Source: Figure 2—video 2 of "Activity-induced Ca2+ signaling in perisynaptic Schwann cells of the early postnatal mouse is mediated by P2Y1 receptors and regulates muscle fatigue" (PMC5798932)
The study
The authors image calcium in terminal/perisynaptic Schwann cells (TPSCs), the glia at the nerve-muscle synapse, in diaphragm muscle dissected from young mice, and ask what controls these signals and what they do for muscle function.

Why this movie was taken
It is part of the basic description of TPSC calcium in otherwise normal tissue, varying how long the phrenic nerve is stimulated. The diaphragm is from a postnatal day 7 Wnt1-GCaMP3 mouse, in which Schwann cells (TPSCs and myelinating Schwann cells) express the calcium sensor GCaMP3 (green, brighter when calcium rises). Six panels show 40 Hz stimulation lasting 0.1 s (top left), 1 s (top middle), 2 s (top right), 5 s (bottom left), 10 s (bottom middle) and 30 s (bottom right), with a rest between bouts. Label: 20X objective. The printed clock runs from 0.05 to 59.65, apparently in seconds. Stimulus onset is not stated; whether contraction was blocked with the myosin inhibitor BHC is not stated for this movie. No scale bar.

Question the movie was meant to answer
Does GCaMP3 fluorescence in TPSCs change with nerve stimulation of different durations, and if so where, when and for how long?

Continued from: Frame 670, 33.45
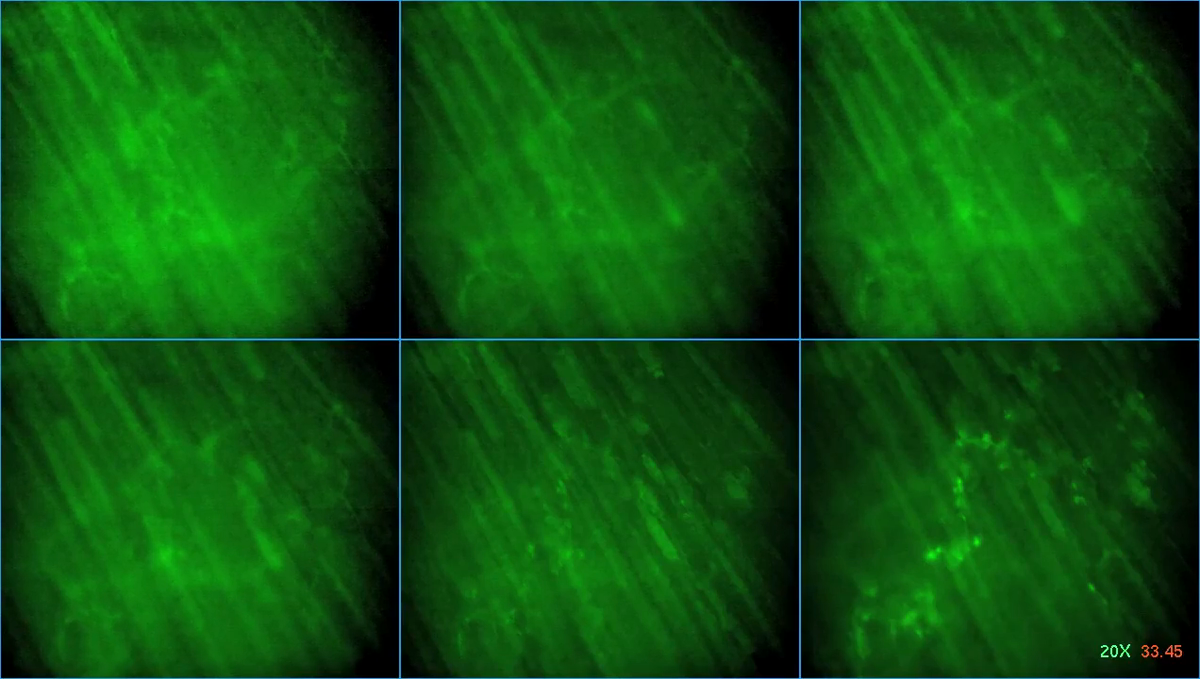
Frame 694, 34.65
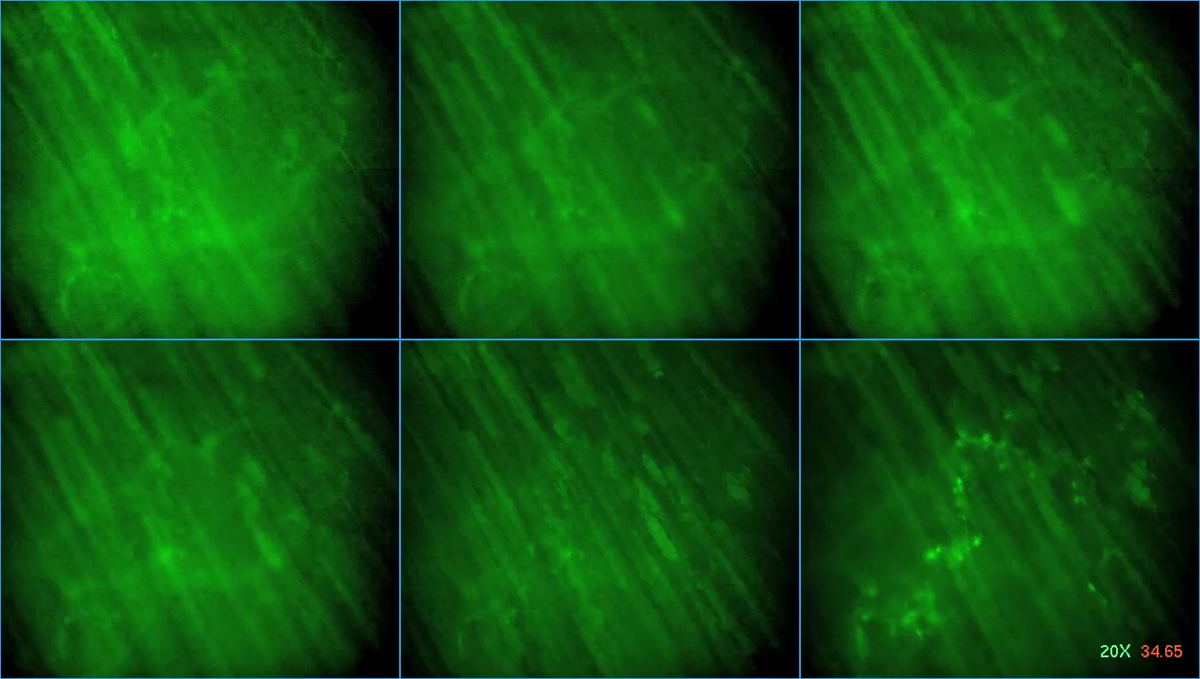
The TPSCs in the 10 s panel have nearly returned to rest: over this 1.2 s the last small GCaMP3 points along the endplate band sink almost into the fiber background, with a trace left along the top of the band. The elongated patches beside the side group stay as they were, which supports reading them as muscle background.

In the 30 s panel, the same TPSCs remain active about 19 s into the train, at roughly 60% of their peak, and continue to soften by a few percent per second. The signal stays in compact clusters, with no continuous nerve branch lighting up between them. Myelinating Schwann cells carry the sensor too, so this suggests the sustained response belongs mainly to glia at the synapses, where transmitter is released, although nerve branches may lie out of focus.

The 1, 2 and 5 s panels show no clear new activity, and the lone patch along a fiber in the 0.1 s panel stays raised without spreading.

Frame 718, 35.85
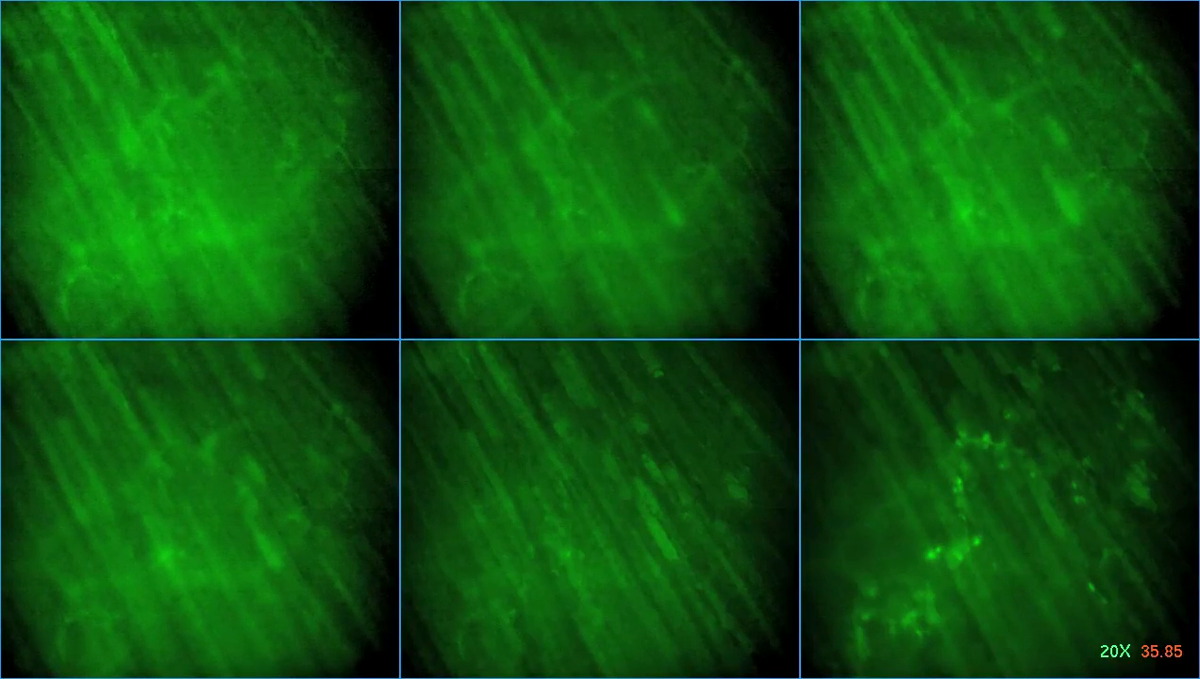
The TPSCs in the 30 s panel remain active in the same compact clusters along the endplate band and in the side groups, but their response is fading during the train: GCaMP3 loses about 6% over this 1.2 s and stands at just over half its peak. These glia have now followed about 20 s of activity, or some 800 impulses. Nerve terminals at other neuromuscular junctions release less transmitter per impulse during long trains, which would produce such a sag; receptor desensitization, partly emptied stores or bleaching could look the same. The band holds up better than the side groups. The remaining signal suggests that enough transmitter still reaches the glia to offset part of the calcium removal.

The 10 s TPSCs have essentially settled: the trace left along the top of the band hardly falls, so it is probably mostly background. The shorter-train panels show no delayed second response from the endplate band. In the 5 s panel, and then in the 1 s panel from about 35.4, a small patch along a muscle fiber away from the band brightens alone, probably a spontaneous rise in a non-synaptic cell.

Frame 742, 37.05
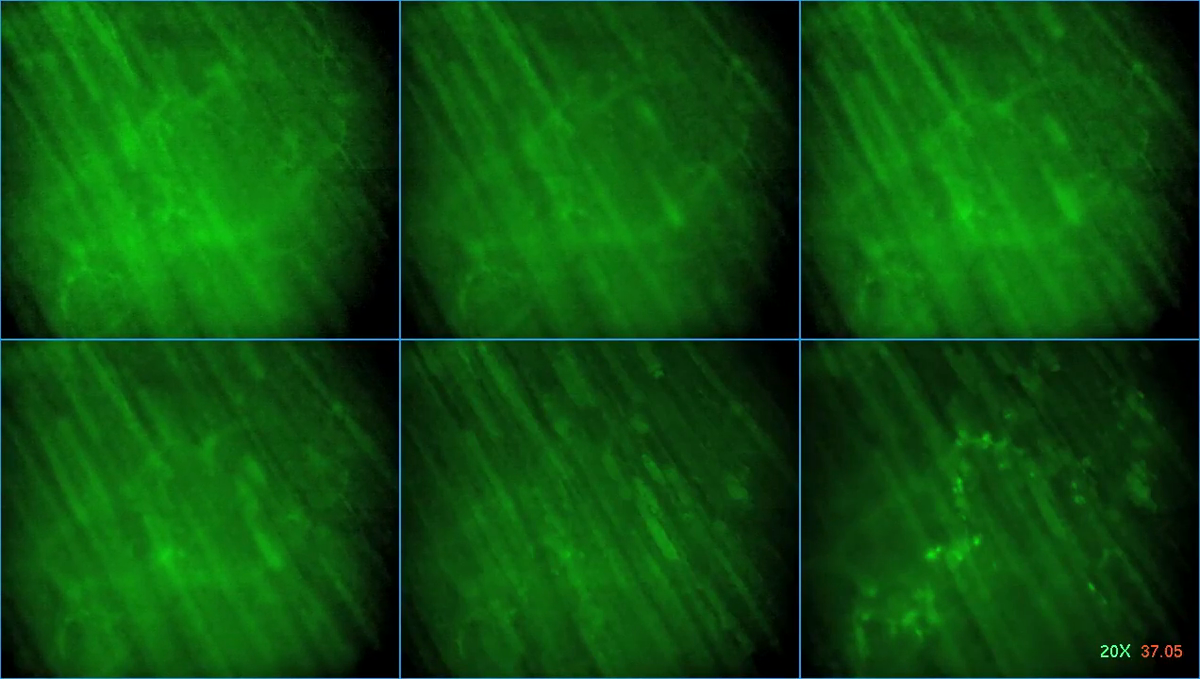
The TPSCs in the 30 s panel stay active but continue their slow fade, losing about 5% of GCaMP3 signal over this 1.2 s along the endplate band and in the side groups. They are about 21.5 s into the train, so supply of calcium to the cytosol falls just short of its removal.

The muscle fibers around these glia show no twitching, but they have not returned to their resting position since the step at stimulus onset; they sit slightly displaced and creep a little further. The muscle is therefore probably holding a weak, fused contraction that is largely but not wholly blocked. This slow shift also softens focus, so part of the glial fade may be optical.

The TPSCs in the 10 s panel remain at rest, and no endplate band lights up late in the four shorter-train panels. The single patches along fibers in the 1 and 5 s panels stay raised, without recruiting neighbors.

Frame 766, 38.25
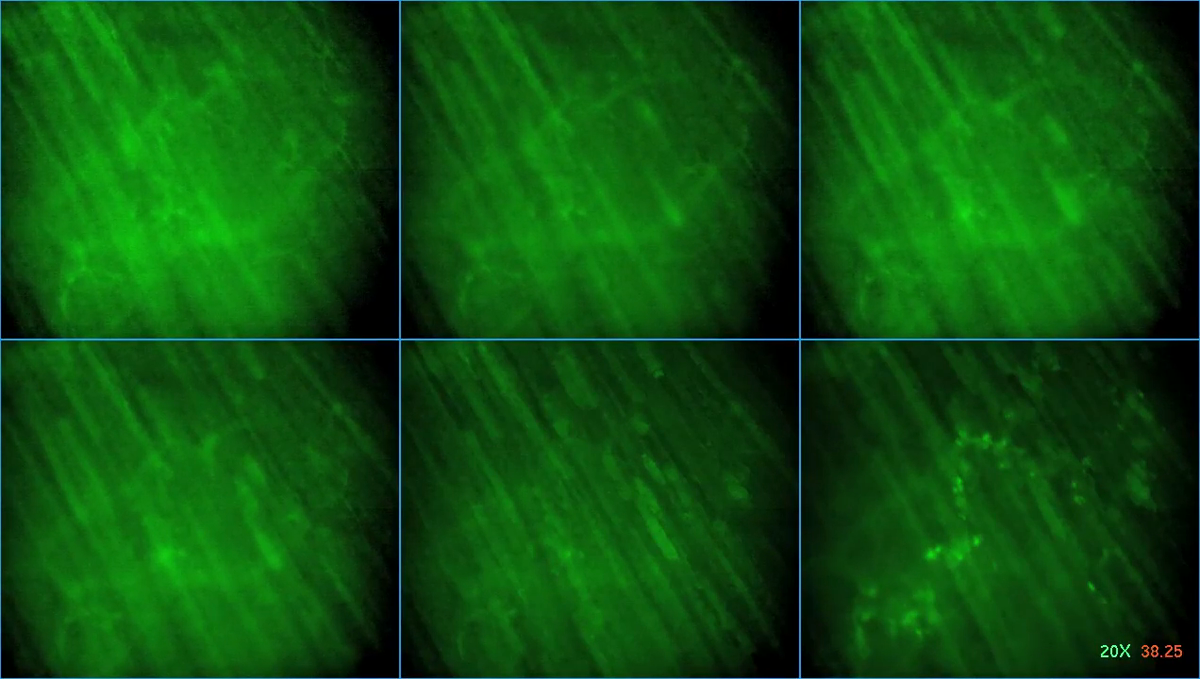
The TPSCs in the 30 s panel keep their calcium raised at about half its peak, about 23 s into the train, and lose another 5% or so over this 1.2 s. The GCaMP3 clusters along the endplate band and in the side groups stay in place while they dim. The slow fade points to fatigue of release or of the glial response, or to bleaching and drifting focus, whereas a steeper fall beginning near 46 would tie the remaining signal to ongoing nerve activity.

The active area does not spread: glia and fibers beside the clusters stay dim despite this long activity. That fits transmitter acting mainly within each synapse, with little recruitment of neighbors by diffusing ATP or cell-to-cell coupling, although weak or out-of-focus responses could be missed.

The TPSCs in the five shorter-train panels remain at rest apart from the isolated patches in the 1 and 5 s panels.

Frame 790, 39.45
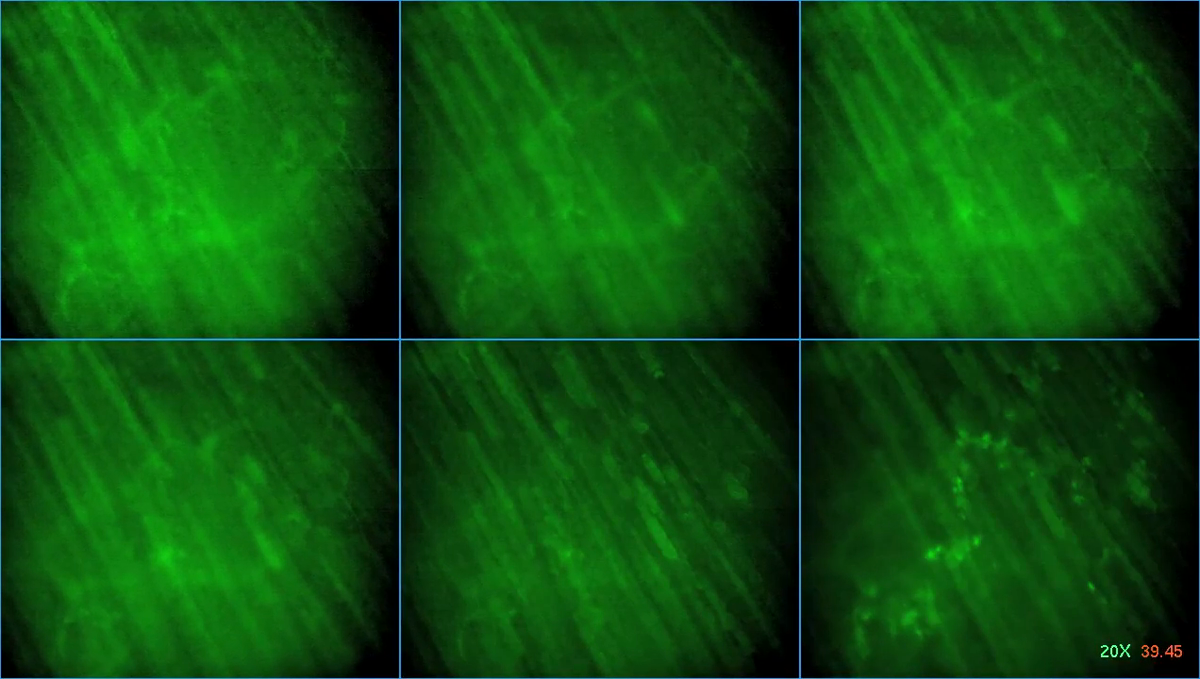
The TPSCs in the 30 s panel still hold about half of their peak GCaMP3 signal, in the same clusters along the endplate band and in the side groups, after a further loss of about 5%. These glia are about 24 s into the train. The 10 s cells were almost back to rest 19 s after their onset, so the difference between the two panels is best explained by continuing nerve activity, not by a long-lived response that a brief train could start and leave running.

The TPSCs of the endplate band in the five shorter-train panels remain at rest. One bout therefore does not visibly leave the glial population excitable without further transmitter. The lone patches in the 1 and 5 s panels are still raised, but they lie outside the band and did not answer the nerve, so they say little about how TPSCs behave after a train.

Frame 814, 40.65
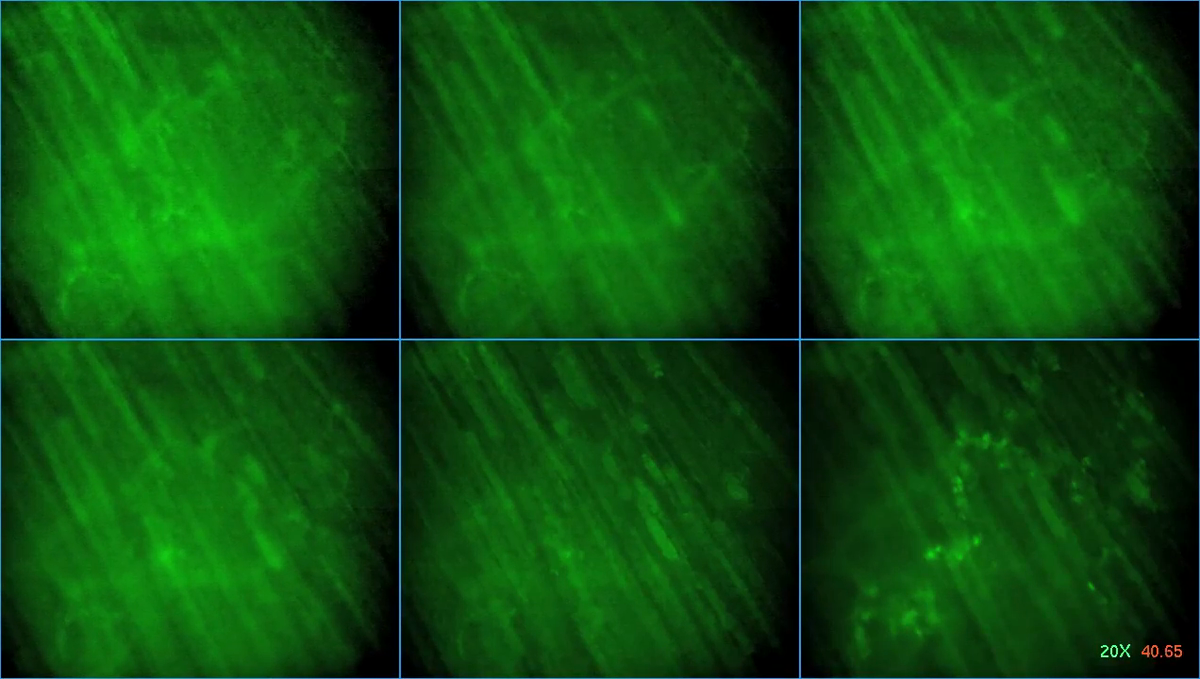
The TPSCs in the 30 s panel keep their calcium raised while losing another 5% or so: GCaMP3 stays up, just under half its peak, in the same clusters along the endplate band and in the side groups. These glia are about 25 s and 1,000 impulses into the train.

The fade is gradual everywhere, and no group of neighboring TPSCs goes dark abruptly, as might happen if impulses began to fail at a nerve branch and silenced its synapses. The phrenic axons therefore probably still conduct to most of these terminals. The inner side cells, now near an eighth of their peak, have faded most, which could mean weaker drive there or a loss of focus. The argument is indirect, because the slow glial signal could bridge brief failures, and at P7 some muscle fibers may still receive a second axon that would mask the loss of one.

The TPSCs in the five shorter-train panels remain at rest apart from the isolated patches.

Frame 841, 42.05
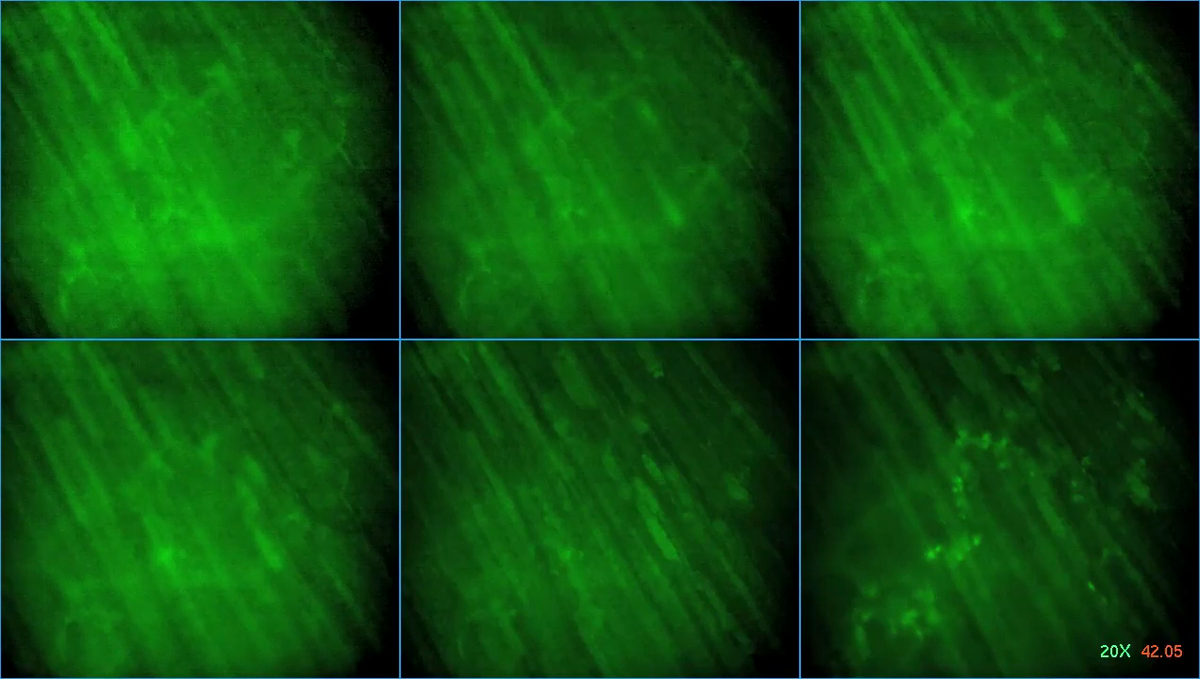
The TPSCs in the 30 s panel keep their calcium raised but continue to lose ground: GCaMP3 falls by roughly 7 to 10% over this 1.4 s, to about two fifths of its peak, in the same clusters along the endplate band and in the side groups. The train is about 26.5 s and just over 1,000 impulses old. For the glia still to be driven this late, the nerve terminals must presumably be recycling vesicles, or releasing enough ATP and acetylcholine at a depressed rate to keep some glial receptors engaged.

A falling signal does not prove an equal fall in calcium. The fiber background also dims, so bleaching takes part of it, and the tissue has crept slightly out of focus under the held contraction. The band dims less at its top than in the side groups, though, and depressed release or a tiring glial response remains a likely share of the decline.

The TPSCs in the five shorter-train panels remain at rest apart from the fading isolated patches.

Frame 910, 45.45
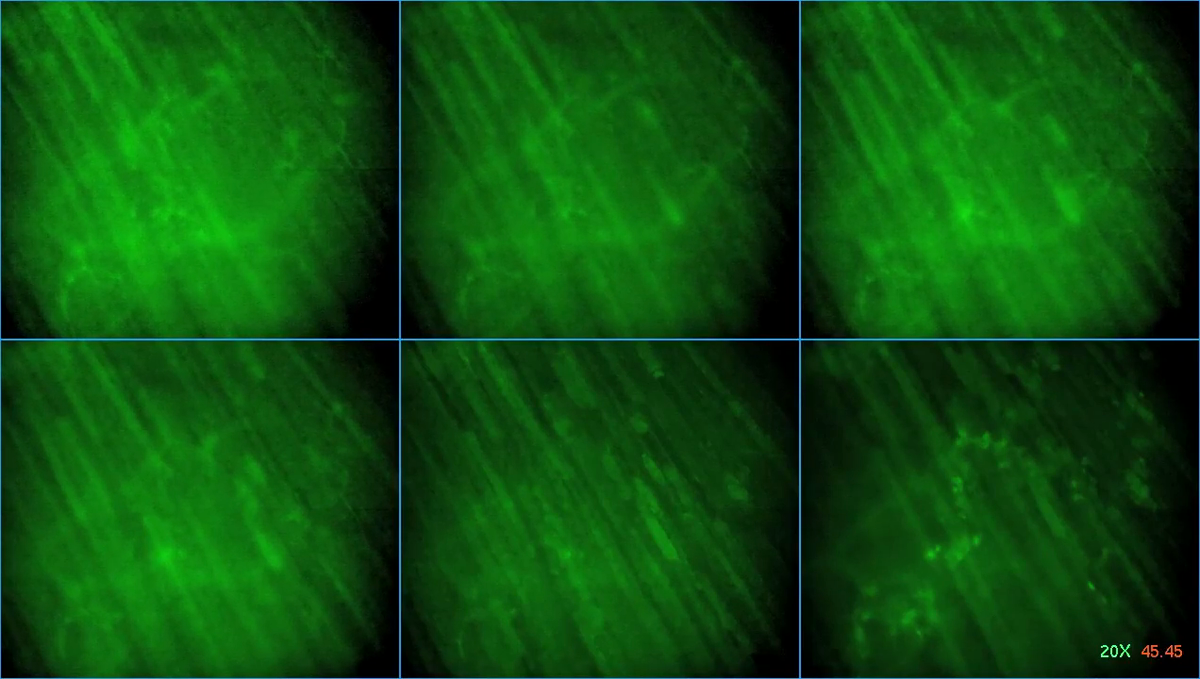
The TPSCs in the 30 s panel are still active about 30 s, or nearly 1,200 impulses, into the train. GCaMP3 stays raised in the same clusters along the endplate band and in the side groups, but it has fallen to about a third of its peak, and it drops by a further sixth or so over these 3.4 s. The decline is gradual, with none of the steep fall that the 5 and 10 s cells showed during recovery. Less transmitter per impulse, receptor desensitization, partly emptied stores, bleaching and focus drift could all contribute, and the movie cannot separate these.

The response has therefore lasted to the expected end of the train, but at a declining level, so some fatigue of release or of the glia is likely. The stronger test of continued nerve drive is whether these cells fall steeply soon after 46.

The endplate bands in the other panels stay at rest. Single spots brighten alone for a few seconds in the 0.1 s panel, near 42 and 44, and in the 1 s panel, near 43 and from about 44.5, probably as spontaneous rises in individual Schwann cells.

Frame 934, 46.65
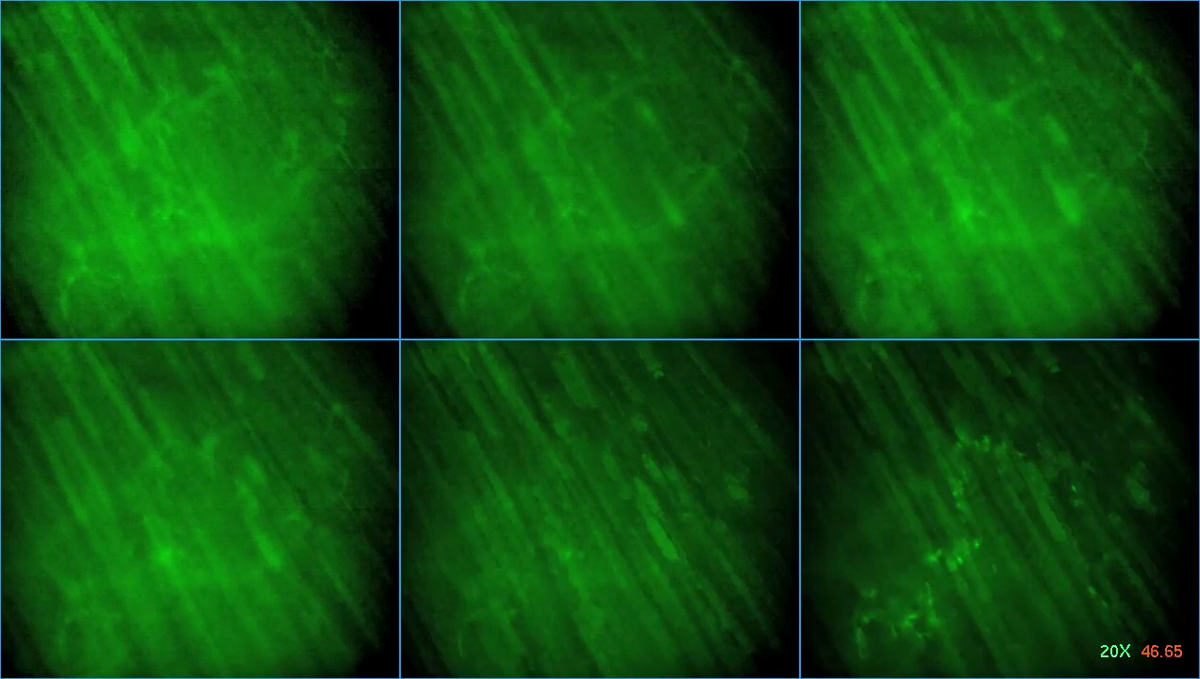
The muscle relaxes as the 30 s train ends, while its TPSCs still hold raised calcium. Between 45.45 and 45.65 the whole 30 s field springs most of the way back toward its resting position: fiber edges sharpen and the GCaMP3 clusters resolve into finer points, after which the fibers creep back a little further. Because fibers and glia change together, this is movement and refocusing rather than a new calcium rise. It comes 30 s after the step at stimulus onset and matches the smaller steps that ended the shorter trains, so it very probably marks the last impulse and the end of a weak, held contraction.

Refocusing lifts the glial signal only slightly, to about two fifths of its peak, so lost focus explains just part of the fade during the train. After the step, the band cells dim only slightly at first, and some side-group cells look flatter, partly from the changed focus. A slow start to recovery would fit lingering receptor signaling and gradual calcium removal, as after the shorter trains, but a steep fall has not yet appeared. The endplate bands in the other five panels remain at rest; one spot at the top of the band in the 1 s panel rises alone and peaks near 46.

